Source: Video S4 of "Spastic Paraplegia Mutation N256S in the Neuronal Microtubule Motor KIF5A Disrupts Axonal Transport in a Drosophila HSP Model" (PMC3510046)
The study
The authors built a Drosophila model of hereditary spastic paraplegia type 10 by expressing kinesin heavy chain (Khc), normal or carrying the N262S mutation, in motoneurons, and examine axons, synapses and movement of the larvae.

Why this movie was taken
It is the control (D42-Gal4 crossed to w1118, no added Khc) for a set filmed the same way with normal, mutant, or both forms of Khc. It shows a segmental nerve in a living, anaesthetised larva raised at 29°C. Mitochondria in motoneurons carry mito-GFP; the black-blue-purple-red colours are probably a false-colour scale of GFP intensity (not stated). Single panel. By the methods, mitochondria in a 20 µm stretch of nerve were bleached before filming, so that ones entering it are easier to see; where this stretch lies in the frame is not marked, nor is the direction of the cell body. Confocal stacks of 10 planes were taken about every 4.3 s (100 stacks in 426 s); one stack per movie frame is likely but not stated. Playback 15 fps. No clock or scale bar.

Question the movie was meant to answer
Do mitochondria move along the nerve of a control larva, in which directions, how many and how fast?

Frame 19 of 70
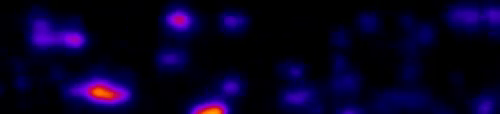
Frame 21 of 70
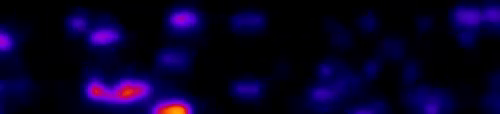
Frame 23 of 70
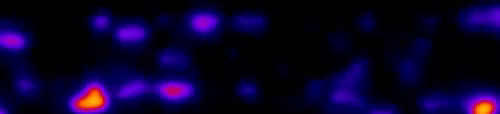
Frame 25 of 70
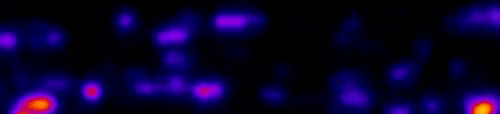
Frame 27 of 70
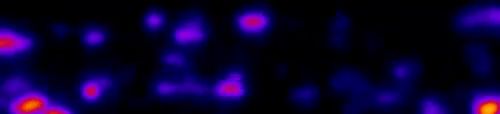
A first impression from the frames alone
Mitochondria at different lateral positions stop at the same two axial positions. Seen by eye: near the one-third position, a dim central mitochondrion stays for most of the movie. A bright compact one on one flank parks level with it (frames 16-22), and later the rear lobe of the two-part arrival (44-50) and the very bright carrier on the opposite flank (44-48) stall there together. Near the three-quarter position, the same carrier pauses (35-36), a central dim mitochondrion holds from about frame 25, and one mitochondrion on each flank stops (from about 54 and 58), so three lie almost in line across the nerve to the end. The notes treat stops as organelle-specific. Inference: a nerve-wide feature such as a glial, tracheal or mechanical constraint, local calcium, or damage at a bleach boundary could raise stopping in several axons at once. Chance is a real alternative because pauses are frequent and alignments were picked after viewing.

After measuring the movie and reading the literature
Level mitochondrial stops: no clear excess over chance
Some mitochondria in this fly nerve do pause level with one another at two places, but most passing ones go straight through and, in this single nerve, the alignment is not clearly more than chance would give, although a weak shared cause is not excluded.

The question is whether mitochondria in different axons of one larval nerve tend to stop at the same two places. If so, something outside the single organelle would be acting across the nerve. Unbleached nerves, a marked bleach box and repeat larvae are missing, so cause is untested.

Most of the named stops are in the pixels. Near one third, a top-flank mitochondrion holds for frames 16-21 and the very bright retrograde carrier for frames 44-49, while the rear lobe of a pair only slows. Near three quarters, the carrier pauses for two frames and one mitochondrion on each flank settles late. In the centre a newcomer meets a dim resident at frames 22-25 and one brighter object remains. Docking, fusion and overlap cannot be told apart.

The excess is missing from the tests that count events. Sixteen of 19 movers cross the one-third site, and 10 of 11 the three-quarter site, in three frames or fewer. With both carriers restored, 4 of 22 dwell five frames or more at one third and 4 of 16 at three quarters (p=0.35 and 0.16; the second is 0.84 after allowing for choice of window). Pauses in different lanes coincide 16 times against 16.3 expected (p=0.55), and 19 against 18.3 after adding missed stops. The first carrier stops at neither site; the second also stops elsewhere.

Some measurements point the other way. Three of the eight organelles slow at the end lie in line (p=0.028, chosen after viewing). In a tracker-free map the two sites are the best-aligned windows of 30, though over the whole field p=0.11. The same map gave p=0.049 in S5 and 0.038 in S7. These faded with narrower or more distant lanes, and simulated blur alone covers the main movie's value. The pair test is weak when few lanes share a site, and the dwell test would miss about half of cases with an added stop probability of 0.2 at one third.

A bleach edge may lie near x=195-200 (inferred), close to the one-third site, but movers do not stall there unusually, and the authors report unchanged velocity after bleaching.

The paper plots these lanes as stacked kymographs in Fig. 5 without comment on pause position. The nearest opened result is extra pausing at mouse nodes of Ranvier, a different structure within single axons.

Conclusion: in this one nerve, independent pauses plus selection after viewing are the best explanation (about 75%). A strong shared stop site is disfavoured; a weak one is not excluded.

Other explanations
1. Weak nerve-wide feature (glia, trachea, bend, local calcium), about 12%. For: the post hoc alignments above. Against: free passage of most movers, no dwell excess. A rise in stopping of about 0.4 is disfavoured; about 0.2 is not excluded at the one-third site. No such structure is imaged.

2. Bleach-edge damage at the one-third site, about 5%. For: frame 1 goes from crowded to sparse near x=195-200, so the box edge may be close (inferred). Against: 4/22 dwell, p=0.35. A 20 µm box from there would end near x=445, so the three-quarter site would be inside it. Untestable without a marked box.

3. Meeting a resident mitochondrion in the same axon, about 5% as cause of the alignment. Seen: one newcomer meets one resident at frames 22-25 and one brighter object stays; docking, fusion or overlap cannot be told apart. It cannot by itself align other lanes.

4. Artefact (stage shift, splice, blur between lanes), about 3%. Neighbours keep moving during stops. Blur alone gave r=0.04 (SD 0.13) in simulation against 0.10 observed, so blur could supply the tracker-free signal.

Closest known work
Nearest opened: PMC11544082 (keyword passages): in mouse sciatic axons anterograde mitochondria pause more at nodes of Ranvier. Same: a fixed axial pause site. Differs: myelinated axons, one axon at a time; fly larval nerves lack such nodes (established knowledge).

PMC4705540 (keyword passages): Drosophila segmental nerve, mito-GFP; bleached stationary mitochondria recover abruptly as movers pass, read as fusion. Same: a resident brightening when another arrives. Differs: single axons, no comparison of positions between axons.

Abstract or opening only: PMC6579510, PMC6160719, PMC6823667.

Left as new: only axially aligned stops in neighbouring axons, not found in 7 searches, and not established here.

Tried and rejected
The first detector returned no spots (coding fault) and was rewritten. The tracker breaks on the fast carriers; both were followed by hand and restored in the dwell test, which raised 3/20 to 4/22 and 4/14 to 4/16. The 'top two sites' statistic had almost no power (0.01-0.47) and is not relied on. Tracker-free correlation was suggestive with wide lanes (main p=0.11, S5 0.049, S7 0.038); it depended on lane width and spacing and lies within the blur-only range, so it is reported but not taken as support. My first draft said both central organelles were only residents from the start; checks show a newcomer at the three-quarter site, so that was withdrawn. Lanes are image rows, not identified axons.

